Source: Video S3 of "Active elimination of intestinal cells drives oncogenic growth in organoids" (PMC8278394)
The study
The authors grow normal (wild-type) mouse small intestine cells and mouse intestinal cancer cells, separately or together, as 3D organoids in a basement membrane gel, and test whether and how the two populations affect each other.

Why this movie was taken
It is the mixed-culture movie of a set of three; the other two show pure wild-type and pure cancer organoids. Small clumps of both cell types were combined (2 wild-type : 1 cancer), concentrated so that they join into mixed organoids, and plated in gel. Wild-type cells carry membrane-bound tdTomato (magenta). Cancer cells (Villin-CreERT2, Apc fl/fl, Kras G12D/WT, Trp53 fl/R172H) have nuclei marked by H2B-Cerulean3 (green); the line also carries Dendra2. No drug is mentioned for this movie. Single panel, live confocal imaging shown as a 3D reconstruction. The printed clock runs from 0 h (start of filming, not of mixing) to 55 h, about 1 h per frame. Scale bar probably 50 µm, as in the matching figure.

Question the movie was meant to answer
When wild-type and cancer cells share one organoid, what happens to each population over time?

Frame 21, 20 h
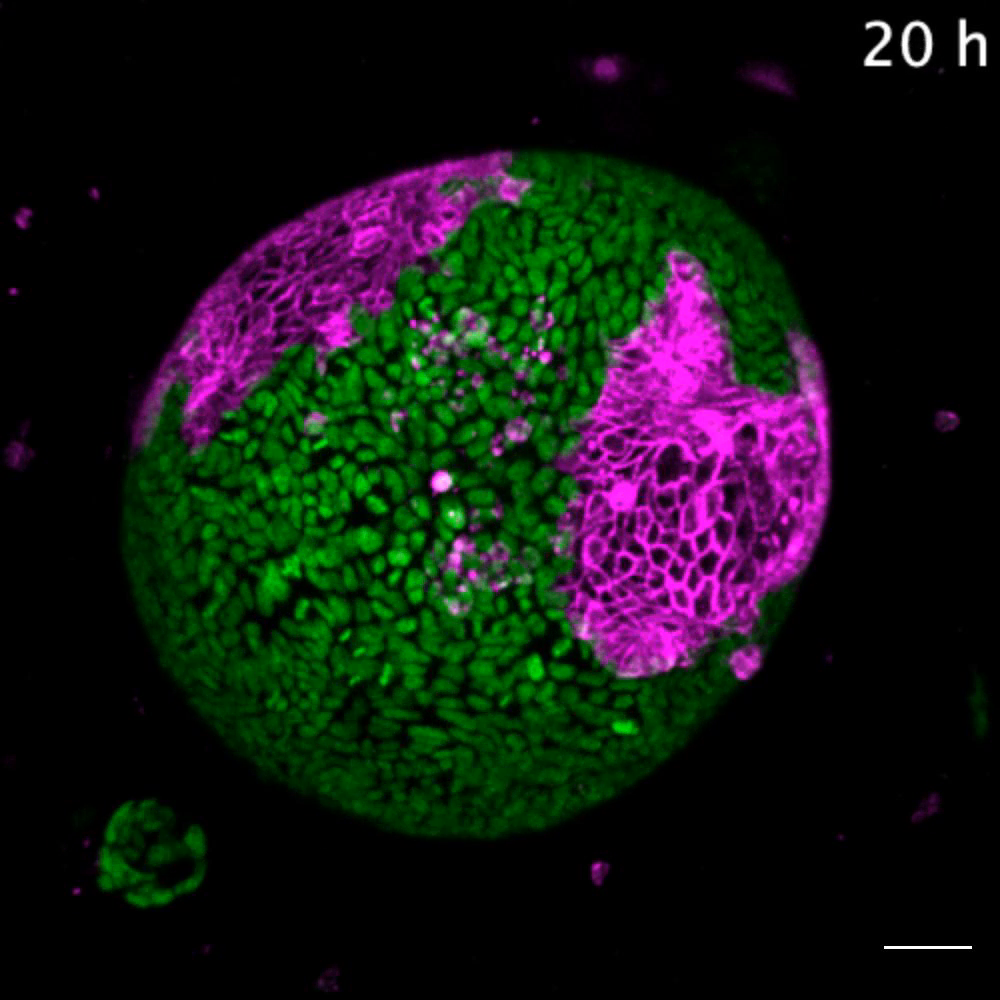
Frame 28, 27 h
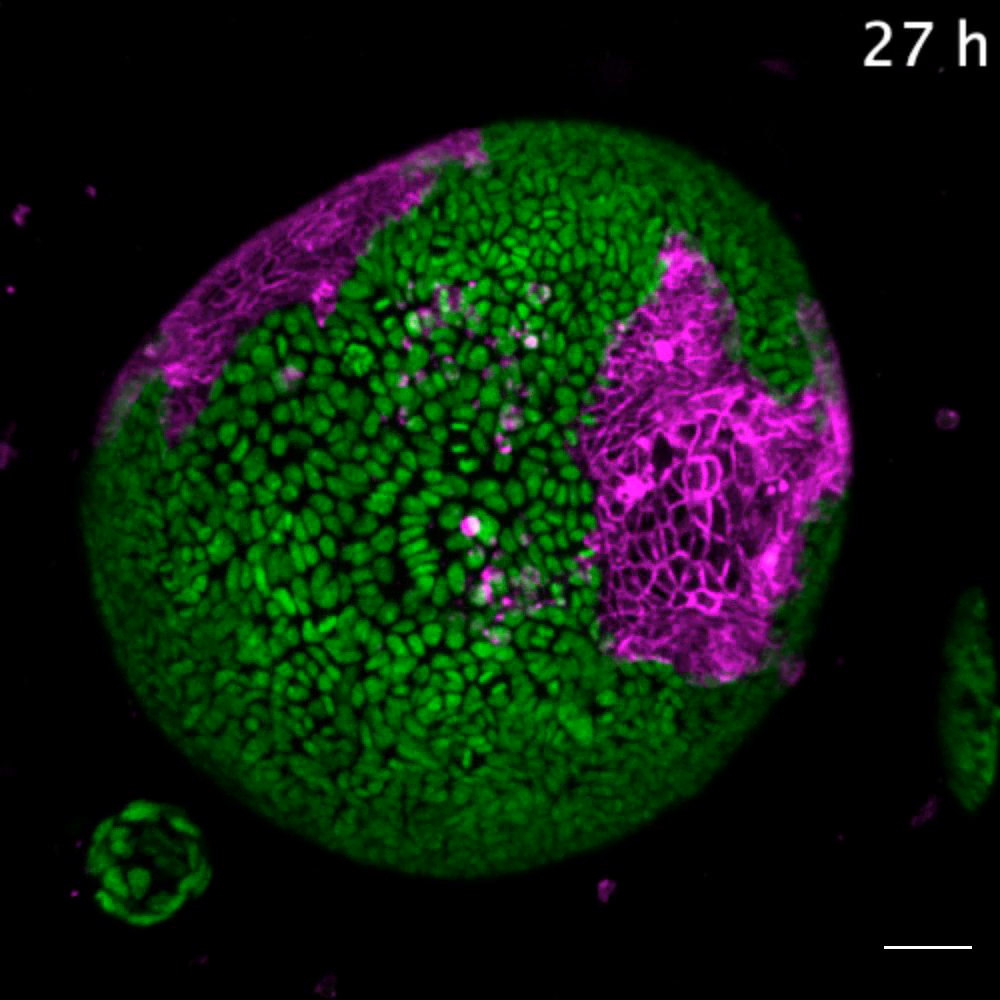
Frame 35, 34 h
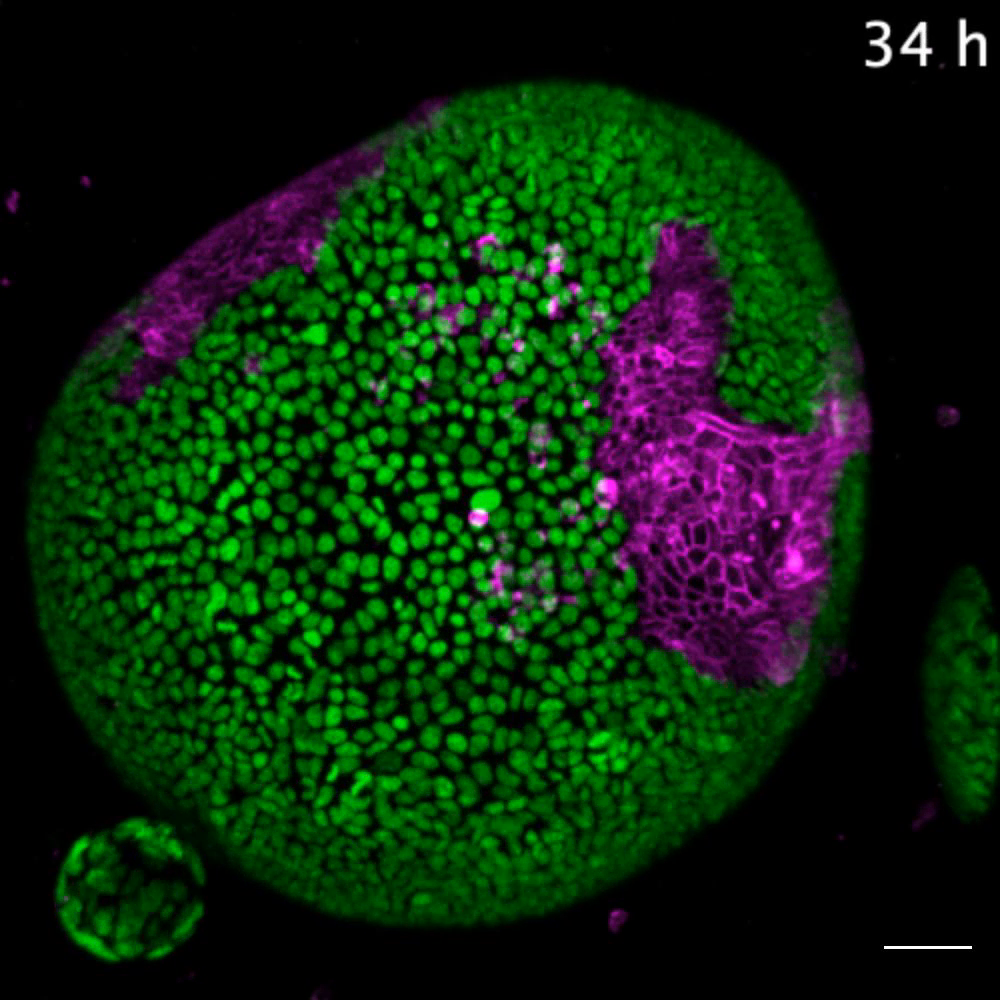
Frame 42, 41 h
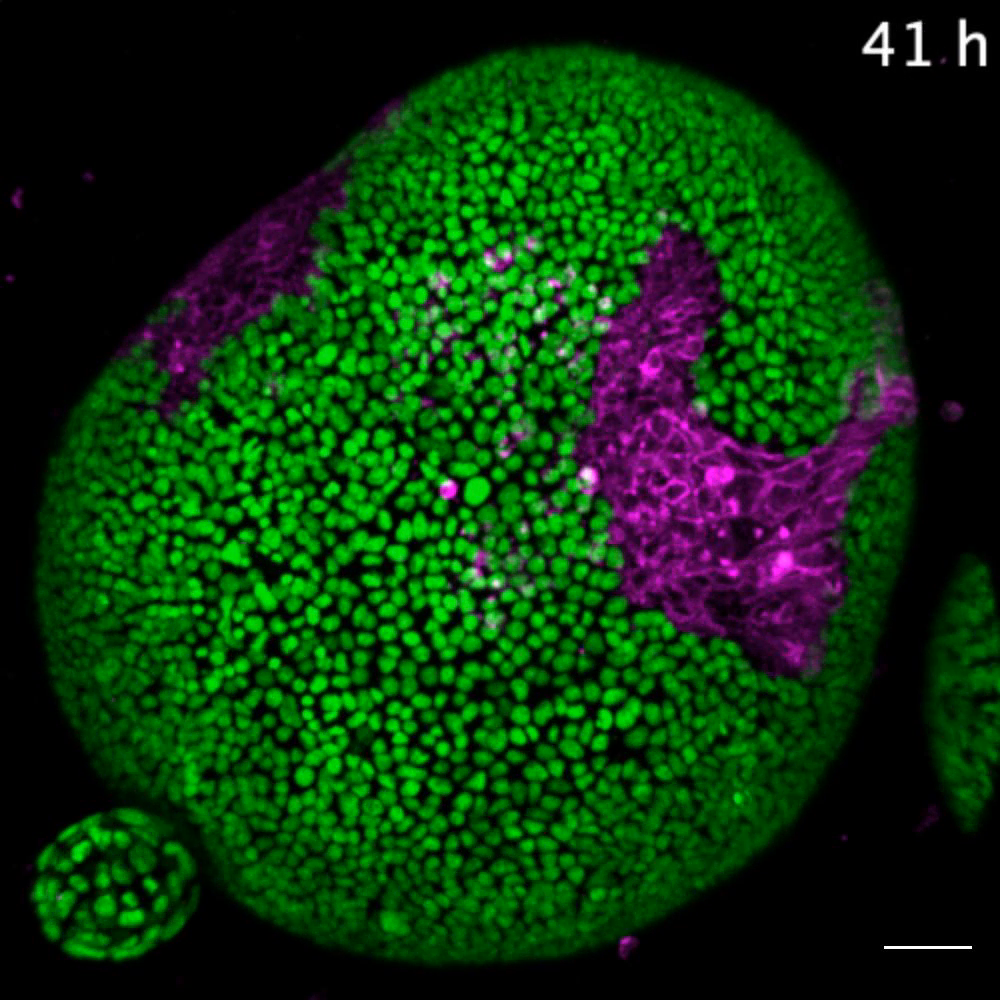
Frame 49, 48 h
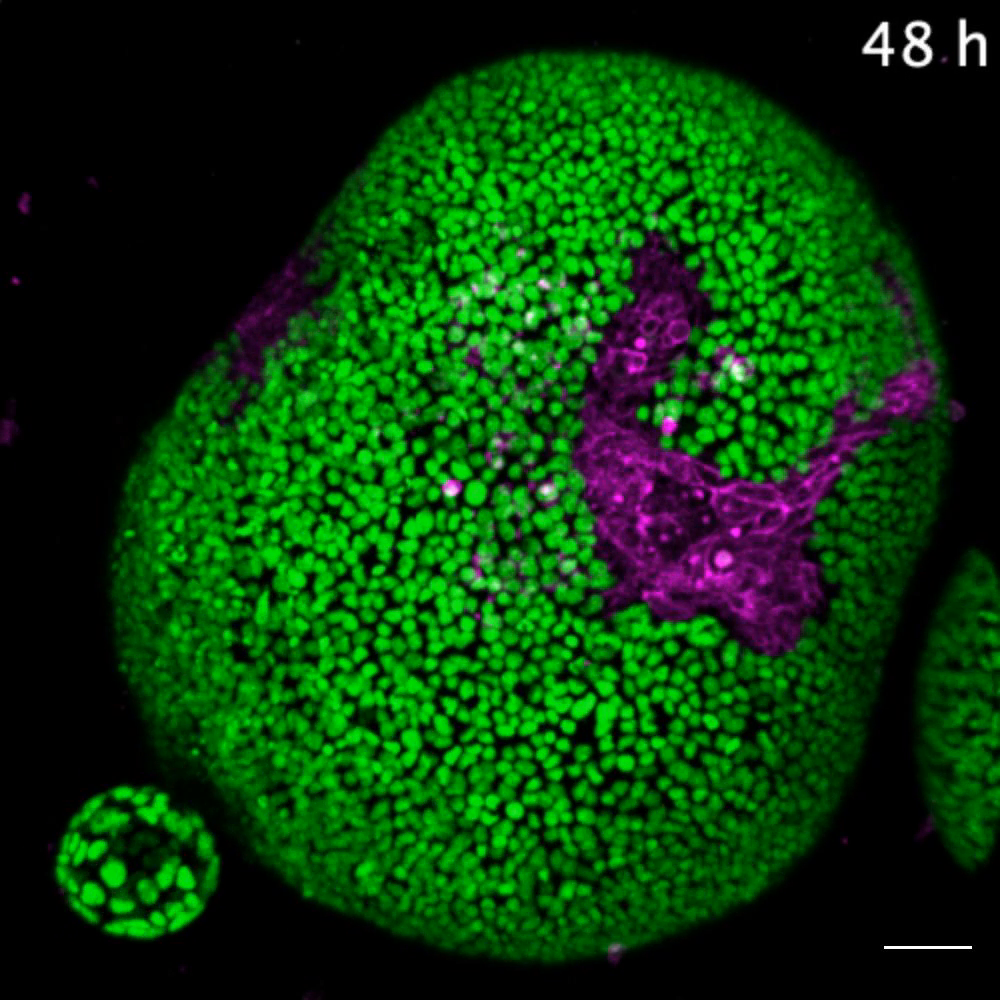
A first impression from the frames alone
Dead-looking wild-type bodies seem to gain cancer-channel signal once they lie over cancer territory. Each body starts mostly tdTomato and later carries a whitish or cancer-channel part. The central body shows a two-part cap by about 22 h. The border body is tdTomato-rich inside the patch at 20-29 h and largely whitish by 37-42 h. The bulge body is tdTomato-rich at 42-45 h and whitish by 50-53 h. A similar delayed change in three bodies could mean that cancer cells engulf wild-type corpses, or that a wild-type and a cancer cell die as a pair. Cancer cells clearing or feeding on the losers would be a different role from simply outgrowing them. Overlap with brightening nuclei, autofluorescence of dying cells and tdTomato fading could all mimic it.

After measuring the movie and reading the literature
Whitened dead-cell bodies are probably overlap with nuclei
Two of three dead-looking normal bodies do turn whiter over cancer territory and one does not, most likely because they lie over green cancer nuclei in a flattened 3D view, so this movie does not show cancer cells eating them.

The test that would settle this, side views of the original stack, cannot be run here. What follows is therefore a judgement from one flattened view.

In this mixed organoid wild-type cells shrink back while cancer cells spread, and some wild-type cells end as round bright bodies. The first reader saw three turn whitish over cancer territory and asked whether cancer cells engulf them. The bodies are real. Two of the three, at the border and in the bulge, do gain cancer-channel signal. The central one does not: it is already pinkish at 14 h, flips repeatedly, and ends with less.

I measured how much of each body is green and compared it with the same outline placed on nearby cancer wall. Split into thirds of each track, the central body goes 0.57, 0.31, 0.37, the border body 0.39, 0.59, 0.72 and the bulge body 0.15, 0.25, 0.66; chance stays near 0.37-0.55. The bulge body ends above chance, which counts against simple overlap, although it has by then moved onto a cluster of nuclei. In the central and bulge bodies most of the green belongs to nuclei that extend well outside the outline. In the border body this fails at first: around frames 39-43 a nucleus-sized green object lies mostly inside it. Late in the film all of its assigned green is shared with outside nuclei. Body green exceeded that of nearby nuclei in only 4 of 77 frames, all beside one unusually bright nucleus. Nuclei brighten and tdTomato fades throughout.

Wild-type debris outside the organoid has almost no green at the start, so autofluorescence is unlikely. In Video S5, one luminal body has no green above background in a six-plane slab in six of six frames, yet up to 38 units in the full 3D view. A second body there, in the cancer wall, stays whitish in the slab and is unresolved.

The paper reports extrusion and caspase activation of wild-type cells (Figures 2 and S5); I found no engulfment in the passages searched. Uptake of tdTomato-labelled damaged enterocytes by normal intestinal epithelium is published (PMC10837083).

Seen: green and magenta coincide in the view, with gains in 2 of 3 bodies. Untested: whether they share a depth, and whether any body is inside a cancer cell. I put projection overlap at about 75% as the main cause and engulfment at under 10%. The claim covers these three bodies only.

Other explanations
1. Engulfment of a wild-type corpse by a cancer cell. For: border body with green mostly inside its outline; central body 13-34 px from a very large nucleus, frames 28-56; whitish wall body in Video S5 frames 11-14. Against: H2B is nuclear, so uptake would not be expected to colour the corpse (inference); the central signal is reversible; late border green is fully shared with outside nuclei (1.00). About 9%.
2. Wild-type and cancer cell dying as a pair. For: two-part caps; the border body. Against: cap position and size change between hours; central and bulge green belongs to nuclei outside. About 6%.
3. Autofluorescence or bleed-through. For: could mimic white. Against: about 14 wild-type debris pieces outside the organoid have mean green excess 0.5-6.7 at frame 1 (not followed later); the border body inside its patch, frames 22-34, shows only display-colour green (mean 20-40). About 4%.
4. Display change alone (brighter green, faded magenta). Contributes to late whiteness; does not explain reversals. About 6%.

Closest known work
Nearest opened paper: PMC10837083 (passages): neonatal, and less often adult, mouse intestinal epithelial monolayers from organoids take up tdTomato-labelled damaged enterocytes, shown with phalloidin and 3D reconstruction. Same: tdTomato debris and intestinal epithelium. Differs: starved cells added to normal monolayers; no cancer cells or competition in the passages read. What would remain new is uptake of competition losers by cancer cells, which this movie does not show.
PMC8278394 (source, passages): extrusion and apoptosis of wild-type cells; no engulfment found.
PMC13006223 (passages): efferocytosis genes altered in mouse gut epithelium during chemically induced colorectal cancer; clearance read indirectly by TUNEL.
Abstract only: PMC5505699 (entosis driven by mitosis), PMC10381133 (cell-in-cell review, gastrointestinal tumours), PMC8689363 (protocol for this co-culture).

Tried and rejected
My first reading, that coverage equals chance in all three bodies, rested on whole-track means; splitting by time showed real gains in 2 of 3, so it was narrowed and its probability lowered from 90% to 75%. The first tracker lost the central body in frames 22-39; those values were discarded. Raw green was replaced by a 0.18 correction, which saturated pixels only bound. In the Video S5 3D panel, green at the body (2-38) is below the surrounding wall (59-74), so the view may not be a plain maximum projection. The 40% nucleus-sharing test depends on watershed segmentation and is noisy by frame. Large-nucleus association: one case; segmentation missed it in frame 38. Pure wild-type movie mmc2 shows only magenta, so it is no autofluorescence control; debris outside the organoid was used (three extra hits were clock text and scale bar). mmc7 has a white-and-green body at the organoid edge from the first hours, not measured.

